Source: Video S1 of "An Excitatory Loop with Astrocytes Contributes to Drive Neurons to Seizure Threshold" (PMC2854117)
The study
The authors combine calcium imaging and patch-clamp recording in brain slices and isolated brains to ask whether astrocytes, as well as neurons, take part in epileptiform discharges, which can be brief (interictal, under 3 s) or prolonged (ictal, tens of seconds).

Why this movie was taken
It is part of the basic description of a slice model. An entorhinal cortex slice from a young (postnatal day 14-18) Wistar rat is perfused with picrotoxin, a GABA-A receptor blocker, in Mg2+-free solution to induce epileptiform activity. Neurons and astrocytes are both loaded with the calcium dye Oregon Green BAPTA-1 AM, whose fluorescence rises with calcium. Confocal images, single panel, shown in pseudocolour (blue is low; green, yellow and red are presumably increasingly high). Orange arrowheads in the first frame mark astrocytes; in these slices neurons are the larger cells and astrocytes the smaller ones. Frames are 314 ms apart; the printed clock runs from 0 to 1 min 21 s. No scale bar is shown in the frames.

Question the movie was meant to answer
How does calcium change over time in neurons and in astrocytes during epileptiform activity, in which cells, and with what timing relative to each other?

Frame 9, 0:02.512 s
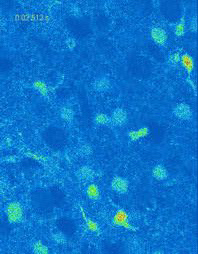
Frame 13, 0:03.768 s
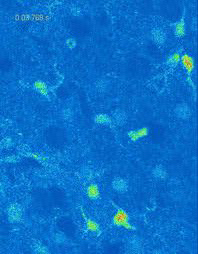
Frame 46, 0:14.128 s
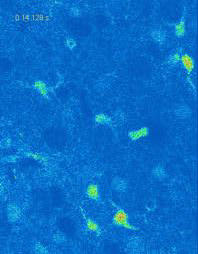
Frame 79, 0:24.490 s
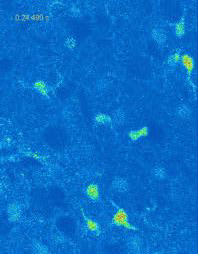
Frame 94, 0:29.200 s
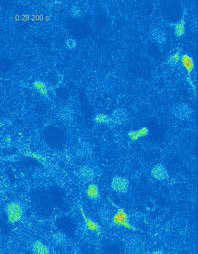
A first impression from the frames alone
A process attached to an astrocyte brightens in the same frame as neuronal bursts. Seen: it rises with the neurons at 2.5, 29.2, 54.6 and 76.6 s, whereas that cell's body responds clearly only during the ictal episode. Inference: it is either a neurite lying on the astrocyte, or a fast astrocytic microdomain served by plasma-membrane entry (for example reversed sodium-calcium exchange during glutamate uptake) that does not need IP3 release. If astrocytic, it would be a second, fast response mode in this preparation.

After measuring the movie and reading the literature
Thread beside an astrocyte flashes with neurons
In one slice recording, a thin strand touching one of six marked astrocytes brightened at 9 of 10 separate bursts of the surrounding neurons while the astrocyte's body did not, most likely because a nerve-cell branch lies against it, though the cell type of the strand was never tested.

What could not be tested comes first: nothing in this movie identifies the strand. There is no astrocyte marker, dye fill, depth stack or drug, so cause and mechanism are inference from one strand on one of six marked astrocytes.

What is seen is firm. In this disinhibited entorhinal slice neurons burst together, and the thin strand brightens at 9 of 10 isolated bursts beyond anything in quiet periods (mean 23.4, quiet SD 4.6; burst 148 fails). No random timing in 10,000 matched it. The rise is in the same 314-ms frame as the neurons, although within the rapid ictal train it follows only 9 of 13 rises. The cell's body responds at 0 of 10 bursts and joins the ictal discharge about 3 s after the strand. Drift, scattered light and repeated frames do not account for it.

Whose strand is it? The same cell's opposite tail is silent at all 10 bursts but brightens with the body in the ictal phase. So do 8 process stretches on 5 other astrocytes, one of which has a weak burst average (p=0.013, uncorrected). The strand is mainly neuron-driven (weight 0.91 against 0.18 for its soma), the reverse of other processes. Its burst signal ends at the body's edge and spreads as a halo beyond the tip. I infer that a dye-loaded neurite lies against the astrocyte, about 78% likely.

Several results go against that. The strand decays more slowly than neurons two frames after the peak (0.50 v 0.31), and all three of its segments carry a small soma-like component, so a real astrocyte process probably contributes. No parent neuron could be traced, and an apparent continuation past the body appeared once only. A fast membrane-entry response in the astrocyte itself therefore keeps about 15%; such events are described in vivo. SR101 or dye filling would decide.

The source paper shows this movie in Fig 1A, where the strand is faintly brighter at the interictal time point, but does not mark or discuss it; the other figures opened plot no process. Two other movies show no similar case, with poor sensitivity. The nearest print result is PMC3198395: with the same dye and epileptiform bursts, 3 of 307 marked astrocytes carried burst-locked signals possibly from neighbouring neuronal processes. What is left as new is a single strand followed through both discharge types with within-cell controls. It is a caution about drawing process regions in bulk-loaded tissue and does not challenge the paper's conclusion about astrocyte bodies.

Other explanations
(a) Fast astrocytic process response by membrane entry (reversed NCX, NMDA receptors): about 15%. FOR: attached, soma silent, same frame; slower decay and a soma-like component; fast events within 100 ms near the membrane are described in vivo (PMC8533159). AGAINST: 0 of 8 other process stretches on 5 astrocytes and 0 of 1 in the same cell show clear burst responses; D lower has a weak average; mechanism entirely untested.
(b) Neurite over a real astrocyte process: included in the main 78%; favoured by the soma-like component.
(c) The marked cell is not an astrocyte: about 4%. AGAINST: soma silent at 10 of 10 bursts and about 3 s late at ictal onset.
(d) Display, compression, movement or scattered light: about 3%. AGAINST: raw channels, narrow, 9 of 10 bursts, absent in neighbours. Compression does limit the fine geometry.

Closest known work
PMC3198395 (passages opened) is nearest: OGB-1 AM in brainstem slices with EGFP-marked astrocytes. With inhibition blocked and epileptiform bursts, 304 of 307 astrocytes had no burst-locked signal; in 3, signals overlapped the astrocyte but might come from neighbouring neuronal processes (maps only partly overlapped EGFP, time course neuronal). Same: pattern, dye, burst setting, proposed reading. Left as new here: one strand in entorhinal cortex followed through interictal and ictal phases, with its own soma, opposite tail and 8 other process stretches as controls; without an astrocyte marker, so weaker on identity.
PMC8533159 (review, passages opened): fast astrocyte microdomain events within 100 ms, not reduced by IP3R2 loss; NCX among candidate routes. Same: the rival idea; differs: in vivo sensory stimulation.
PMC4471369 (passages opened): SR101-verified astrocytes in low-Mg2+ seizure-like events; somata only.
PMC6513884, PMC6102320 (not opened): models of NCX reversal in astrocyte processes.

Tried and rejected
- Continuation past the soma (lower left): 27 at burst 1, then -3 to 5.
- Parent neuron by burst-regression map: only a halo or short second strand at the tip.
- Different lateral drift of strand and soma: strand dx -0.8 to -1.5, neurons -0.8 to -1.7, soma -2.5, but the soma centroid is biased by its fading tail; not used.
- "Decay equals neuronal": rejected; slower at +2 frames.
- "Strand has no astrocyte component": rejected; soma weights differ from zero.
- Drift, scattered light, chance.
- F far stretch (no ictal gain) and soma-B trace (saturates) not used.

